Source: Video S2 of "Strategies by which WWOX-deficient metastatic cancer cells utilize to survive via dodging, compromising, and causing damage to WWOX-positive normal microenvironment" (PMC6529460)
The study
The authors seed two cell populations, with or without the protein WWOX, in the two reservoirs of a culture-insert, remove the insert to leave a cell-free gap of about 500 µm, and film the cells by time-lapse microscopy. They test how WWOX status and several signalling pathways affect cell behaviour in co-culture.

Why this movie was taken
It is part of the basic description of knockout and wild-type cells facing each other, in the high-density version (Video S1 is the low-density one). Mouse embryonic fibroblasts (MEF) are filmed: Wwox -/- (knockout) on the left, Wwox +/+ (wild type) on the right, as labelled, with the gap between them. It is a single greyscale view with no fluorescent marker evident; the bar at upper right is a grey-value scale. The text says 2% serum was used in this co-culture to limit cell division. Such recordings lasted 24 to 48 h; the frame interval and exact length of this one are not stated, and no clock is visible in the frames seen. Scale bar 200 µm.

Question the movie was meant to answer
How do cells of each genotype move once the barrier is gone, and how do they behave if they come near cells of the other genotype?

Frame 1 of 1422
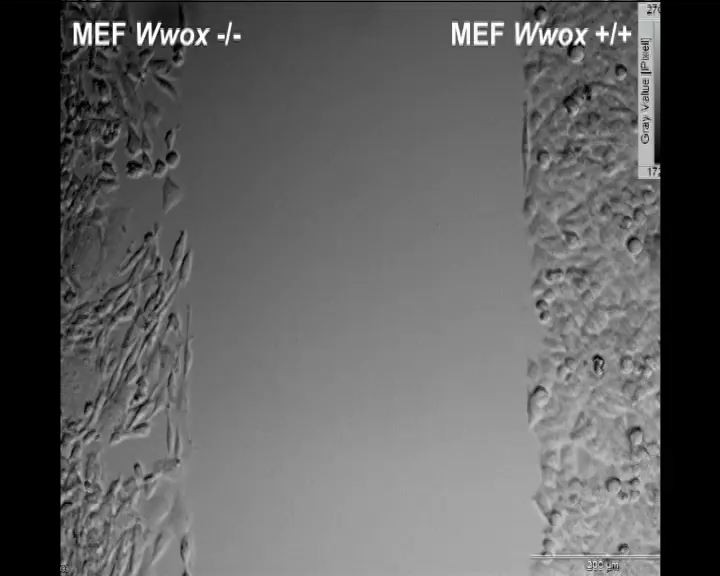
Two populations of mouse embryonic fibroblasts face each other across bare substrate, at or near the moment the barrier between them is removed. Fibroblasts normally crawl by pushing out actin-driven lamellipodia, gripping the substrate through integrin adhesions and pulling up the rear with myosin. A free edge polarises them outward, because contact with neighbours restrains protrusion on the other sides. WWOX is a WW-domain adaptor protein that binds many signalling partners, so its loss could alter speed, direction, cohesion or the response to a foreign neighbour. With 2% serum limiting division, advance into the gap should mostly report migration.

For now both fronts are still nearly straight, moulded by the insert wall, and no cell has entered the roughly 500 µm gap. The knockout cells are mostly slender spindles, many aligned in oblique streams, with bare patches between them. The wild-type cells form a flatter, nearly continuous layer, with rounded cells on or among it that may be incompletely spread, dividing or dying. Some edge cells on both sides lie parallel to the former wall, so they are not yet polarised toward the space. The difference in form may reflect genotype, but unequal local density could also contribute.

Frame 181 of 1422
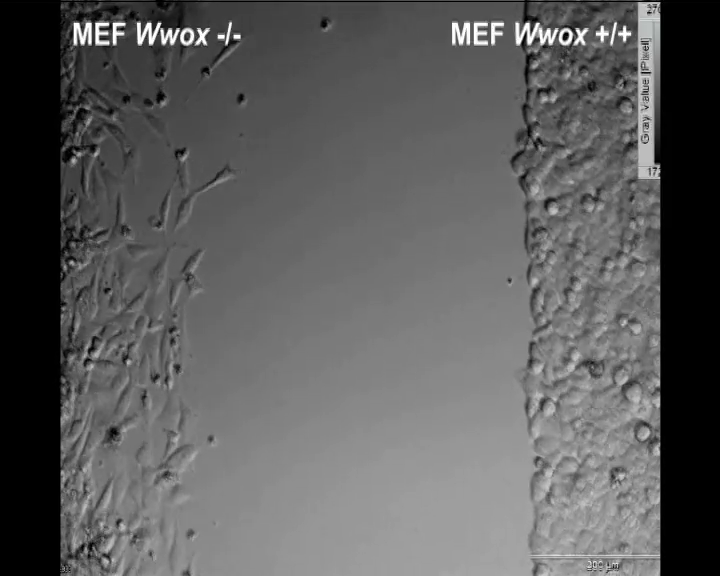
The knockout cells are loosening into individually moving fibroblasts, while the wild-type cells hold together as a sheet, so neither population has yet closed much of the gap. The oblique knockout streams break up as cells separate, reorient and spread across the bare patches behind the edge. At the upper front a cluster of rounded cells spreads into spindles, so rounding there was reversible. A few spindles extend into the gap, the furthest still-attached one by less than 100 µm; lower down, the front barely moves. Much of their motility is therefore rearrangement rather than directed advance, probably because open space inside the population also relieves contact restraint.

Some of the foremost knockout cells die instead of advancing. At least three, two spindles at the upper edge and a lone elongated cell that had reached much farther into the gap, collapse within a few frames into blebbing, then condensed bodies that do not respread or divide. That sequence looks like apoptosis, perhaps favoured by low serum, although nothing in the movie marks the pathway.

The wild-type layer becomes more cobbled and its margin sharper, with only small local bulges, consistent with strong cohesion or crowding restraining escape. The populations have not met.

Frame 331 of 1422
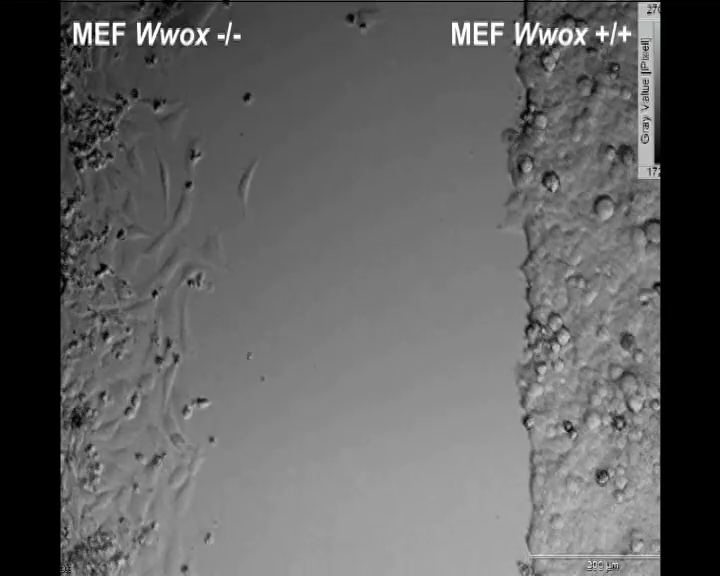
Single knockout fibroblasts are now leaving their front, while the wild-type sheet only probes the gap from a margin that stays anchored. One spindle that was reaching out of the upper knockout edge breaks its last contacts and sits alone roughly 80 µm ahead, but then gains little ground and lies nearly parallel to the front. A second spindle leaves higher up with a dark body on its rear, crawls to about mid-gap and reaches the condensed remains of the earlier lone cell. The remains then move with it, so they have stuck to it or been taken up; fibroblasts can engulf apoptotic cells (PMC5712531). Losing contact thus permits escape without guaranteeing persistent direction.

Death and division now occur side by side in this front. One mid-front cell detaches, blebs and breaks into compact fragments, probably by apoptosis. Farther down, a spindle rounds up and within about ten frames has become two bodies joined by a thin bridge, probably a division despite the low serum. Behind them, many knockout cells flatten and broaden.

Wild-type edge cells extend pointed protrusions, most clearly along the upper margin, so they can polarise outward; probably cell–cell adhesion holds their bodies back. The sheet loses some of its cobbling, and a rounded cluster gathers near the edge, its darker granular members probably dying.

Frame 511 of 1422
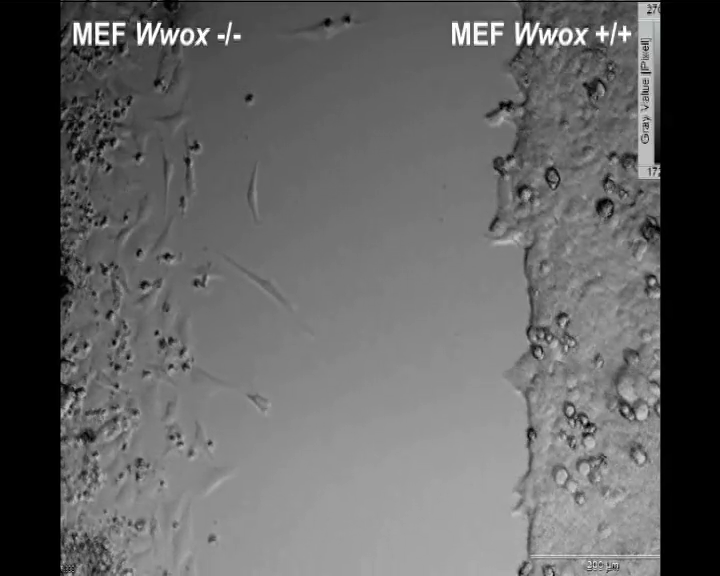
Knockout fibroblasts keep escaping singly, while wild-type cells send out lamellae but stay attached to their sheet. A mid-front knockout cell stretches into the gap, breaks away and becomes a long spindle pointing obliquely toward the wild type. Below it, the probable division completes. One daughter elongates and crawls out beyond the edge, while the other, at first a small knob on the connecting thread, flattens against the front. The escaping daughter then alternates between a broad front and a compact shape, with a thin strand behind it that is either its own tail or the process of a follower. The earlier lone spindle hardly moves, so freedom from neighbours still does not ensure persistence.

Near the upper mid-gap, the cell bearing two dark bodies stretches out again with both still on it. They remain condensed while the living cell moves, which fits carried remains.

A wild-type edge cell spreads a lamella, rounds up, and the same spot then puts out a pointed protrusion, suggesting retraction or division, though no daughters are resolved. Higher up, a lobe advances roughly 50 µm without detaching. Several smooth spheres on the sheet turn dark and crumpled, probably dying. The fronts remain too far apart for contact responses.

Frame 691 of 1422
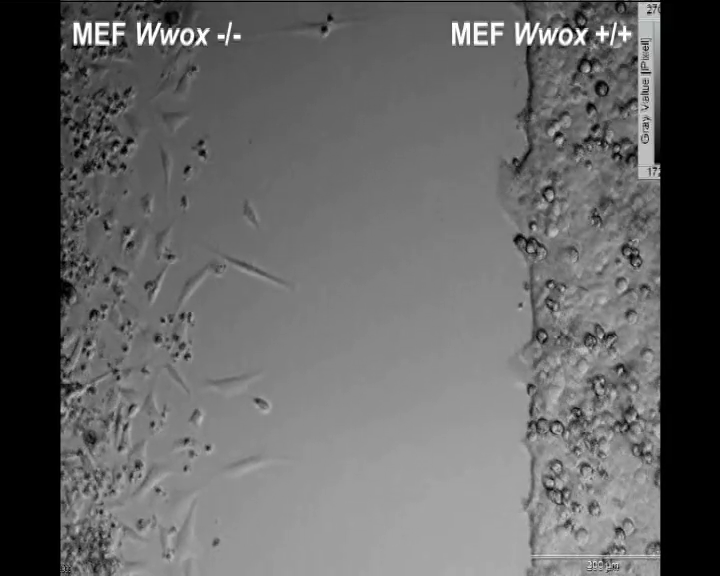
Neither front gains much ground, because protrusion keeps being undone by retraction. The lone upper knockout spindle shortens, stays rounded for roughly 75 frames and then re-spreads almost where it was, probably through loss and rebuilding of adhesions. No daughters appear, and it stays round far longer than the earlier dividing cell did, which argues against division. The mid-front spindle pulls back its long leading process and swings to a new angle, while a second fibroblast stretches out to touch its rear. Below, the compact leader rounds, briefly spreads and compacts again, and the strand behind it now resolves at least partly into a separate follower cell. Only the lowest escaping cell clearly advances, by roughly 50 µm.

On the wild-type side, the upper pointed protrusions collapse, then a broad, thin lamella spreads from the same stretch, so edge cells remain protrusive although the sheet holds its line. Rounded cells become much more numerous on the layer, many later dark and granular, suggesting crowding-driven extrusion or death; some may be mitotic. The genotypes still have not met.

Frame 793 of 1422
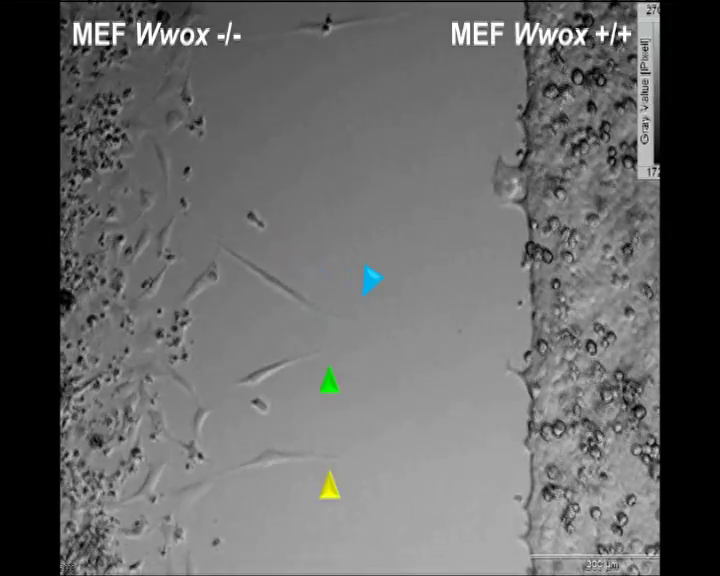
Three knockout fibroblasts now hold their protrusions long enough to extend toward the wild-type side, so the net stall of the last interval is easing. The arrowheads, added by the authors, pick out these cells. The upper spindle mostly lengthens: its thin leading process gains roughly 80 µm while its rear barely moves, suggesting that front adhesions form before the rear releases. The middle cell shifts its body forward by about 50 µm and brings its rear along, completing the crawling cycle. The lowest cell also advances, over a long trailing strand that may include a follower. Their shared heading could reflect open substrate or a diffusible cue, and nothing here separates the two. Two nearby compact cells re-spread only briefly.

Wild-type cells still probe without leaving. One lower lamella narrows into a hooked, pointed protrusion, while higher up a rounded body bulges out behind a spread lamella, still attached to the sheet. At least 250 µm separates the marked leaders from it.

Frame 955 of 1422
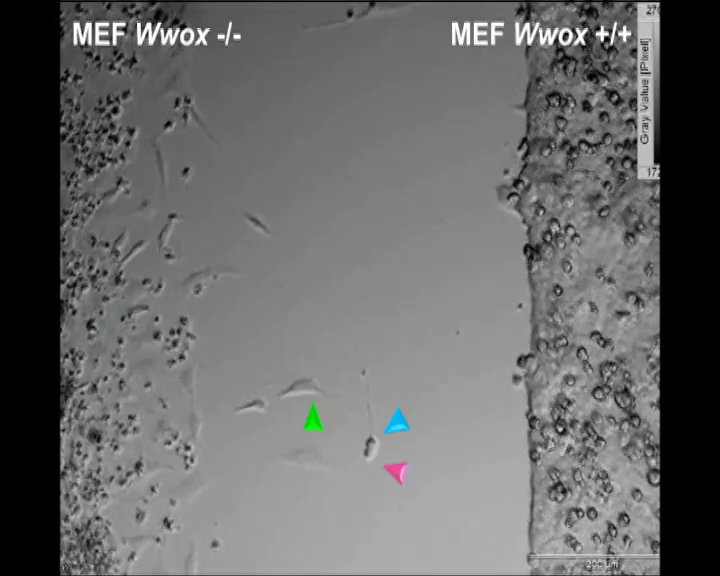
The leading knockout fibroblast turns away from its course toward the wild type before any contact, then rounds up and appears to divide. The cell first stretches obliquely across the gap, then its leading process bends and the body swings to run alongside the wild-type front, covering roughly 250 µm and staying over 200 µm from the sheet. A diffusible signal from the wild type could repel it, but chance reorientation fits too. Its tip also came close to the middle knockout leader's, which then pulled back before advancing again, so sibling contact inhibition is possible.

Late in the interval the turning cell collapses from a fully spread spindle to a ball within a few frames, leaving a thin retraction fibre along its old rear. The ball is already two-lobed, and the authors add a second arrowhead. Mitosis is therefore the likely cause, rather than adhesion loss alone, although the lobes have not yet separated. The lowest leader frees its trailing strand and flattens, but its tip stalls. The earlier shared heading has therefore broken down.

Wild-type cells withdraw their hooked protrusion, the upper lamella shrinks around a darkening body, and rounded cells bulge from the margin, while the sheet holds its line.

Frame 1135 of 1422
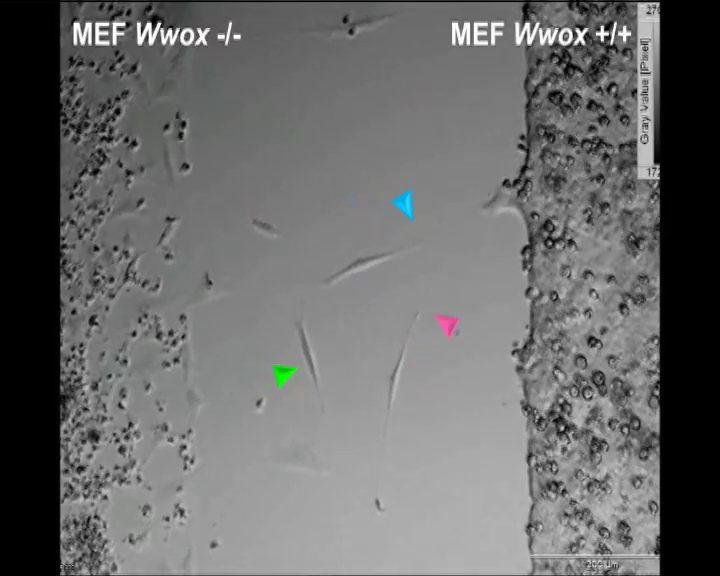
The two-lobed leader completes its division: the lobes part, elongate and become two end-to-end spindles linked for a while along the old cell axis. This is the second division seen among the front knockout cells, so 2% serum limits but does not abolish division. The retraction fibre left by the mother still leads away from one daughter. Such fibres guide daughter respreading in other cells (PMC7614879), which would explain the shared axis and opposite departures.

One daughter first crawls alongside the wild-type front and veers back toward its own side, then broadens and repolarises toward the wild type. The other reverses near the edge of view and heads back, drawing out a long tail. The same research group reports that WWOX-deficient cells often divide near WWOX-positive cells, one daughter probing forward while the other returns home (PMC8211909). Here the division occurs over 200 µm away and both daughters end up pointing toward the wild type, with tips roughly 150 µm from the sheet. Any repulsive signal is therefore not an absolute barrier at this range. The middle knockout leader comes close to the fresh daughters, then turns away and settles, consistent with contact inhibition between siblings.

The wild-type lamella stretches into a larger, pointed protrusion, still rooted in an otherwise stationary sheet. The genotypes have not touched.

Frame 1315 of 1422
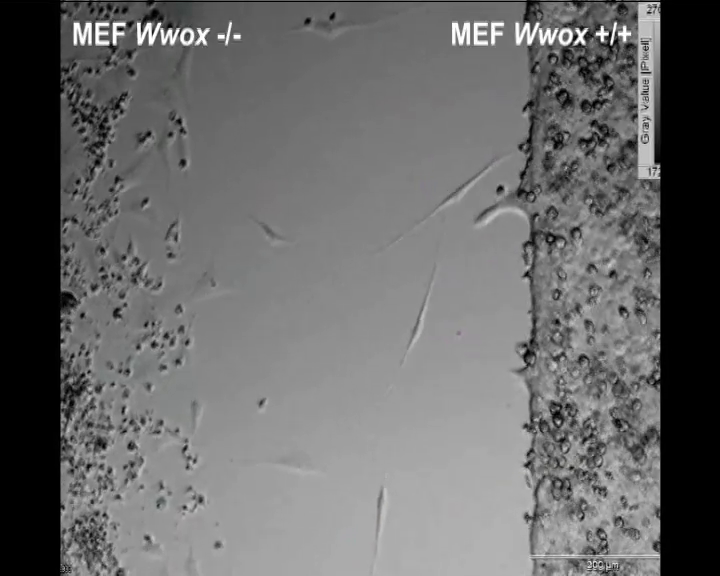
A knockout fibroblast apparently touches a wild-type cell for the first time and recoils. The daughter with the long tail stretches until the tail lets go, and its body jumps forward as stored tension recoils, typical of adhesion-limited retraction. Its thin leading process then grows to the tip of the rooted wild-type arm and appears joined to it for several frames. The process collapses within about three frames, leaving a small nub on the arm, and the body backs off by about 75 µm before extending anew to within roughly 50 µm. Touch, retraction and reversal are the usual steps of contact inhibition of locomotion (PMC4761371). Because knockout cells also turned near their siblings, the response need not be specific to genotype.

Its sister covers roughly 170 µm with the rear following, a complete crawling cycle, and holds its thin tip within about 10–20 µm of the sheet; contact there is not resolved. Both approaches argue against a long-range repellent that excludes all knockout cells, but allow one that acts at short range or on contact.

The middle leader resumes crawling, passes the place where the sibling's tail had been anchored and travels along the gap, roughly 200 µm from the sheet. Wild-type cells narrow their protrusion into a curved arm and put out a new small point lower down, but none escapes.

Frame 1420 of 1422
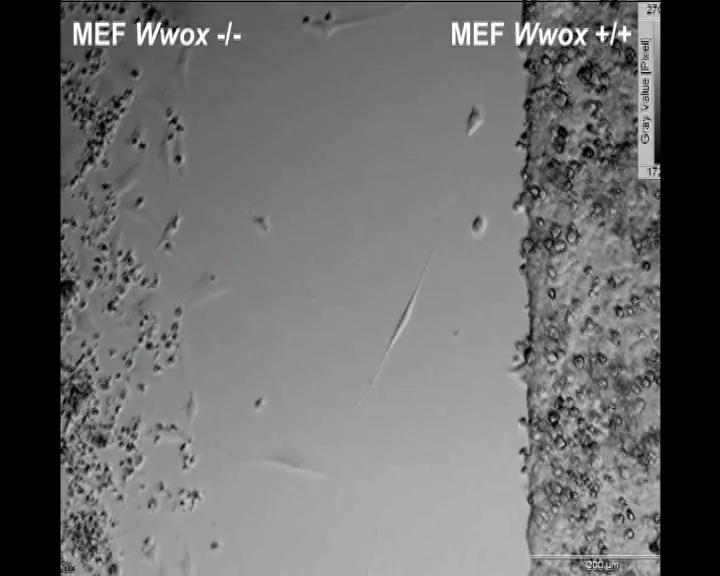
The wild-type sheet finally loses a cell into the gap. Its rooted arm straightens, material gathers at the tip while the stalk thins, and then the link breaks: a rounded cell stays about 65 µm out as the stump recoils into the sheet, taking with it a dark body that had sat on the arm. The arm therefore held, or came to hold, a cell body. Actomyosin tension probably overcame the cell–cell adhesions. The cell then stays round for about 50 frames without producing daughters, several times longer than either knockout division took, so poor adhesion or early death is likelier than mitosis, and it does not migrate.

The knockout daughter beside the margin first thins, then abruptly loses, the process that reached the sheet's edge, and turns to run alongside the sheet. It stretches, suddenly frees its rear, ends about 120 µm farther along and compacts. Contact is not resolved for this cell, but the loss resembles its sister's recoil from the wild-type arm, so short-range or contact repulsion is favoured without excluding spontaneous repolarisation. That sister now extends away from the wild type, and the middle leader leaves the view.

The movie effectively ends with the gap open: knockout cells disperse singly, the wild-type sheet largely holds, and genotype and density remain confounded.

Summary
Fibroblasts crawl by extending lamellipodia, anchoring them and releasing the rear, while neighbours restrain them through contact and adhesion. Times are frame numbers, because the frame interval is unknown. Both fronts start nearly straight at the edge of the gap (1). By 181 the knockout streams are loosening, and several of the foremost knockout cells bleb and condense (about 61–130). By 331–511 single knockout cells escape, one after a probable division at the edge (322–346). Their protrusions are then often undone by retraction (691), until three leaders extend toward the wild type (793). One leader turns, runs parallel to the opposite front, rounds and divides (952–967). One daughter reaches the tip of a wild-type arm, then its process collapses and it backs away (about 1243–1252). The other comes within about 10–20 µm of the wild-type margin (1315), then turns alongside it and compacts (by 1420).

Wild-type cells repeatedly spread lamellae and arms, but their sheet advances only about 15–20 µm overall, probably held by cell–cell adhesion. One rounded cell is left outside after an arm breaks (about 1366). Rounded and granular bodies accumulate in both populations, and the gap stays open.

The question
The movie answers this partly. Knockout cells disperse singly, with long processes, frequent turns and poor persistence (331–1420). Wild-type cells remain a cohesive sheet that probes but barely advances. The one apparent contact between genotypes ends in abrupt retraction and reversal (1249–1252), and the second daughter also loses its process at the margin (1348–1351), which fits short-range or contact repulsion. An earlier turn over 200 µm away (by 955) could be a distant signal or chance. Knockout cells also turned near their siblings, so the response may be general contact inhibition. In the paper's companion movies, knockout facing knockout fills its gap and two wild-type sheets advance until they meet, so neither genotype is unable to close a gap. Those cultures differ in density and perhaps in serum, however, and only a few cells approached here, so the differences cannot be attributed to WWOX alone.

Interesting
First, knockout cells divided at least once, and probably twice, in 2% serum, the second time within the open gap, and those daughters left along one axis in opposite directions. Retraction fibres, which guide respreading in other cells (PMC7614879), may set that axis. I am confident of the second division but unsure of the mechanism. Histone and membrane reporters, with laser cutting of the fibres, would test it.

Second, death competes with migration. Leading knockout cells bleb and condense, and one living fibroblast carries two dark bodies for most of the movie. On the wild-type layer the area of dark bodies roughly doubles between 511 and 1420. Related work reports that WWOX-deficient cells kill WWOX-positive cells at a distance (PMC8211909), and that serum deprivation alone kills wild-type MEF more than knockout MEF (PMC12897155). Many rounded bodies also lie on the sheets in the wild-type-only movie, so their presence alone does not show killing by knockout cells. Annexin V, caspase and viability-dye imaging at matched densities and several serum levels, with each genotype alone as control, would separate these.

Third, the wild-type margin stays smooth and taut although its cells protrude, and a stump recoiled when the arm broke. A contractile actomyosin band or strong junctions could hold the edge; this is a tentative idea. Actin, myosin and cadherin imaging, laser ablation of the margin, and myosin inhibition or cadherin blocking would test it.

